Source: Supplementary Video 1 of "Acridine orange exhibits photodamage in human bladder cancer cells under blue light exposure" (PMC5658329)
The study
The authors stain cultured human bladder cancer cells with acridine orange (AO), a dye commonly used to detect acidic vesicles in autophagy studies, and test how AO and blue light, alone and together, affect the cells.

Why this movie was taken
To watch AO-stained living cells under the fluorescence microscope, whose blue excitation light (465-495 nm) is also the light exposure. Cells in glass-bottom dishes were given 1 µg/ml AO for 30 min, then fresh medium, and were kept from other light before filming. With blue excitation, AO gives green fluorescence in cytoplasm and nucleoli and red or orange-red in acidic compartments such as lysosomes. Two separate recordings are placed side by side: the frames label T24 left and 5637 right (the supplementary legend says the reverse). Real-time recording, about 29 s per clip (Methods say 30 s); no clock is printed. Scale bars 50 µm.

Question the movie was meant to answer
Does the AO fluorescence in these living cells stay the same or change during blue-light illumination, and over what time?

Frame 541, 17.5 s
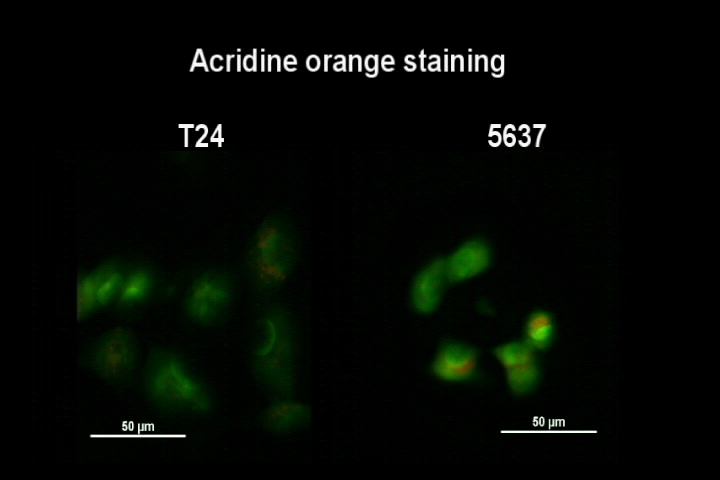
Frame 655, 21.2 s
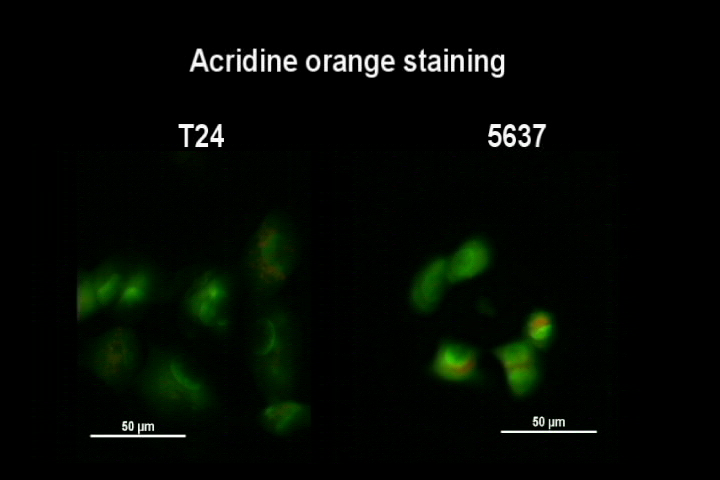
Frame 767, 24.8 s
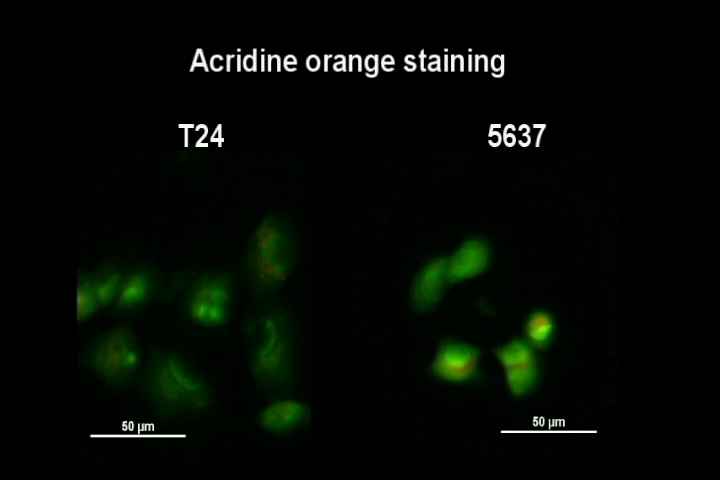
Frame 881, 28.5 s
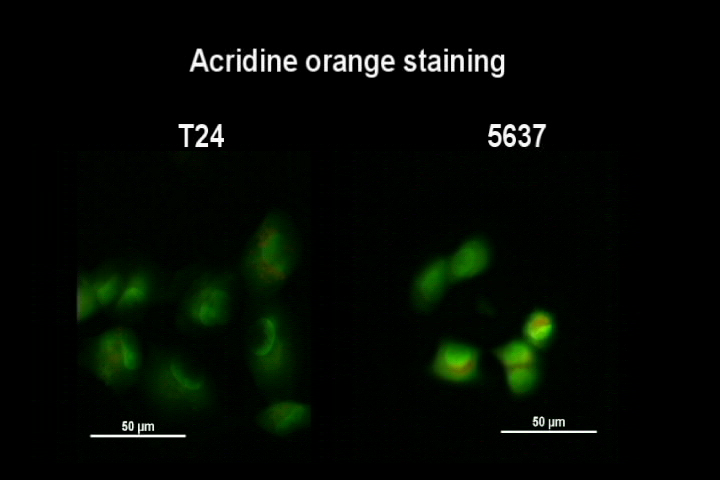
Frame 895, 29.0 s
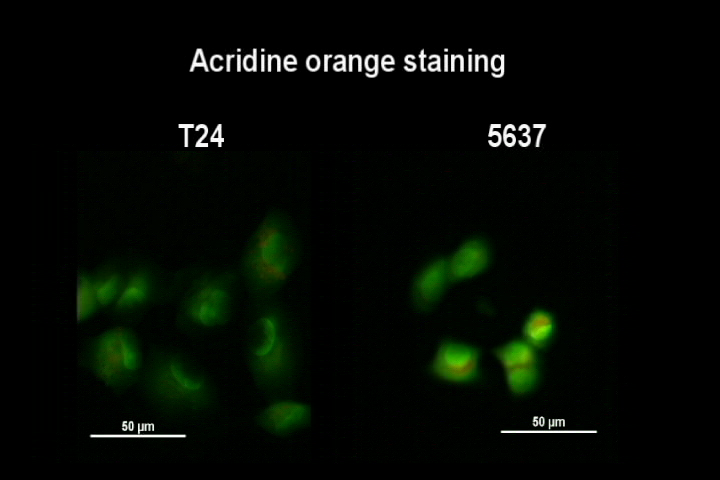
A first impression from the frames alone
A round flash turns within about 2.5 s into a sharp-edged band that persists. Frames: a compact focus appears at 24.8 s, becomes a larger round spot by 25.7 s, and by 27.3 s is an elongated band with a sharp edge that lasts to 29.0 s. The notes report the focus and the band, but not that one may become the other. Known: small free dye in cytosol should even out within seconds. Inference: dye from one local failure may enter or bind a thin continuous structure (nuclear-envelope lumen, perinuclear ER, or a fold of the nuclear margin) and spread along it. This may be the birth of the arcs seen earlier in other cells. Alternatives are a second release beside the first, or a bleb pressing on the nucleus.

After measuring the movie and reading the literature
Bursting vesicles brighten one side of the nucleus
Under blue light, a round burst of acridine orange over one cell's nucleus stayed where it was and faded slowly, while a faint line already present along the nuclear edge nearest the dye-filled vesicles was brightened step by step by this burst and several others.

What could not be tested comes first: widefield video has no depth and no marker, so what the dye binds, and whether the flash lay inside, above or below the nucleus, is unknown. The paper's other movies cannot show it.

Blue light makes acridine orange burst out of acidic vesicles. The first reader saw one burst in the lower-left cell seemingly become a sharp band, and proposed dye spreading along a thin lumen around the nucleus.

The burst is real: it appears by frame 767, more than triples local green at its peak, and is among the strongest in the left clip. Its orange part fades faster than its green, as expected of concentrated dye diluting, although no red vesicle was visible there just before.

In this one cell the burst does not turn into the band. The focus stays in place and fades slowly. The line beside it was already faintly present, was strengthened by an earlier release, and shows in Figure 2 before the bulge. It then gained in three further local steps. About 18 of 42 grey levels came with the flash, some of it blur, so a share from the flash remains possible. Other cells had bursts of their own at some of these frames, but no box shifted as a whole.

What is the line? Mapping nuclear outlines from Figure 2, the rim facing the vesicles is brighter late in 5 of 7 nuclei, including this one; in 2 of 7 it is darker. Those two touch other cells, and the red signal giving their direction is sparse, as it also is in one of the five. Thin arcs occur in 2 of 7. Two of the five were uneven from the start, and in the two arc cells the rim's contrast with nearby cytoplasm did not increase. Retention of released dye at the near nuclear edge is therefore the favoured inference, at about 55%; blurred one-sided light over a bleached nucleus is its main rival. Inward broadening was measured in one cell and was unsteady.

The source paper calls the process AO translocation and points an arrow at this bulge; the passages read describe neither the bursts nor the edge. Firework-like flashes and growing nuclear staining under light are published. What is left is a one-sided pattern in part of the cells, of modest interest, testable by confocal sections with a lamin marker.

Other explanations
1. First reader's: one release spreads along a thin lumen or fold. About 8%. For: band +14 at the flash; thin arcs in 2 of 7. Against: earlier line, fixed focus, 3 later local steps.
2. Entirely separate releases with no share from the flash: about 5%. Against: rise at the flash, although blur is not excluded.
3. Bleb or out-of-focus edge: about 5%. Against: fixed place on the nuclear outline and sharp in Figure 2; no z data.
4. Focus drift, display scaling or compression making the steps: about 3%. I earlier said neighbours do not step; that was too strong. At 767, 801, 821 and 853 the box median change is at most 1.2 grey levels in size in all 8 boxes, but other cells have local events of their own (up to 20 in C at 767, 24 in G at 801, 17 in G at 821), so local bursts coincide although no global step occurs.
For part 2 only: one-sided light from nearby cytoplasm blurred over a bleached nucleus, about 25%. For: widefield; rim/cytoplasm ratio did not rise in B or C. Against: late near rim exceeds near cytoplasm 1.5-1.6 fold in A, B, C, D and G, which haze alone should not give. RNA, damaged DNA, perinuclear ER or a vesicle in a nuclear fold are not separated.

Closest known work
Nearest: PMC8616321 (opened in passages): under blue light red AO vesicles turn into green firework-like flashes as dye dilutes; AO stains nuclear DNA increasingly as light stress grows; cites AO-filled lysosomes in nuclear envelope invaginations. Same: bursts and nuclear gain. Left as new: one-sided nuclear edge and stepwise build-up, not in the passages read.
PMC10459729 (opened): blue light releases AO with green rise; AO binds live nuclear DNA poorly, RNA sparsely. Same release; no edge pattern in passages read.
PMC12610399 (opened): blue-light green flashes of nematode gut granules expand and dissipate; no added dye or nuclear band in passages read.
PMC6867626 (opened): intercalators largely excluded from nucleosomal DNA, relieved by nicks; bears on binding only.
PMC5658329: source paper.

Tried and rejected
Flash moving into the band: rejected. Flash uniquely long-lived: not kept; 0.61 left at 2 s exceeds five cytoplasmic releases in the same cell (0.07-0.45), but releases in other cells keep 0.7-0.8 and late values are contaminated. First hand ellipses missed several nuclei and were replaced by outlines mapped from Figure 2 (fit residual up to 1.1 px). Cell E was cut by the frame edge and left out. Diffusion coefficient: not kept, because the source was still releasing and the scale was wrong. Flash at a nucleolus: one coincidence (about 3 px, about 1.5 um), not pursued. Other movies as controls: different modality.

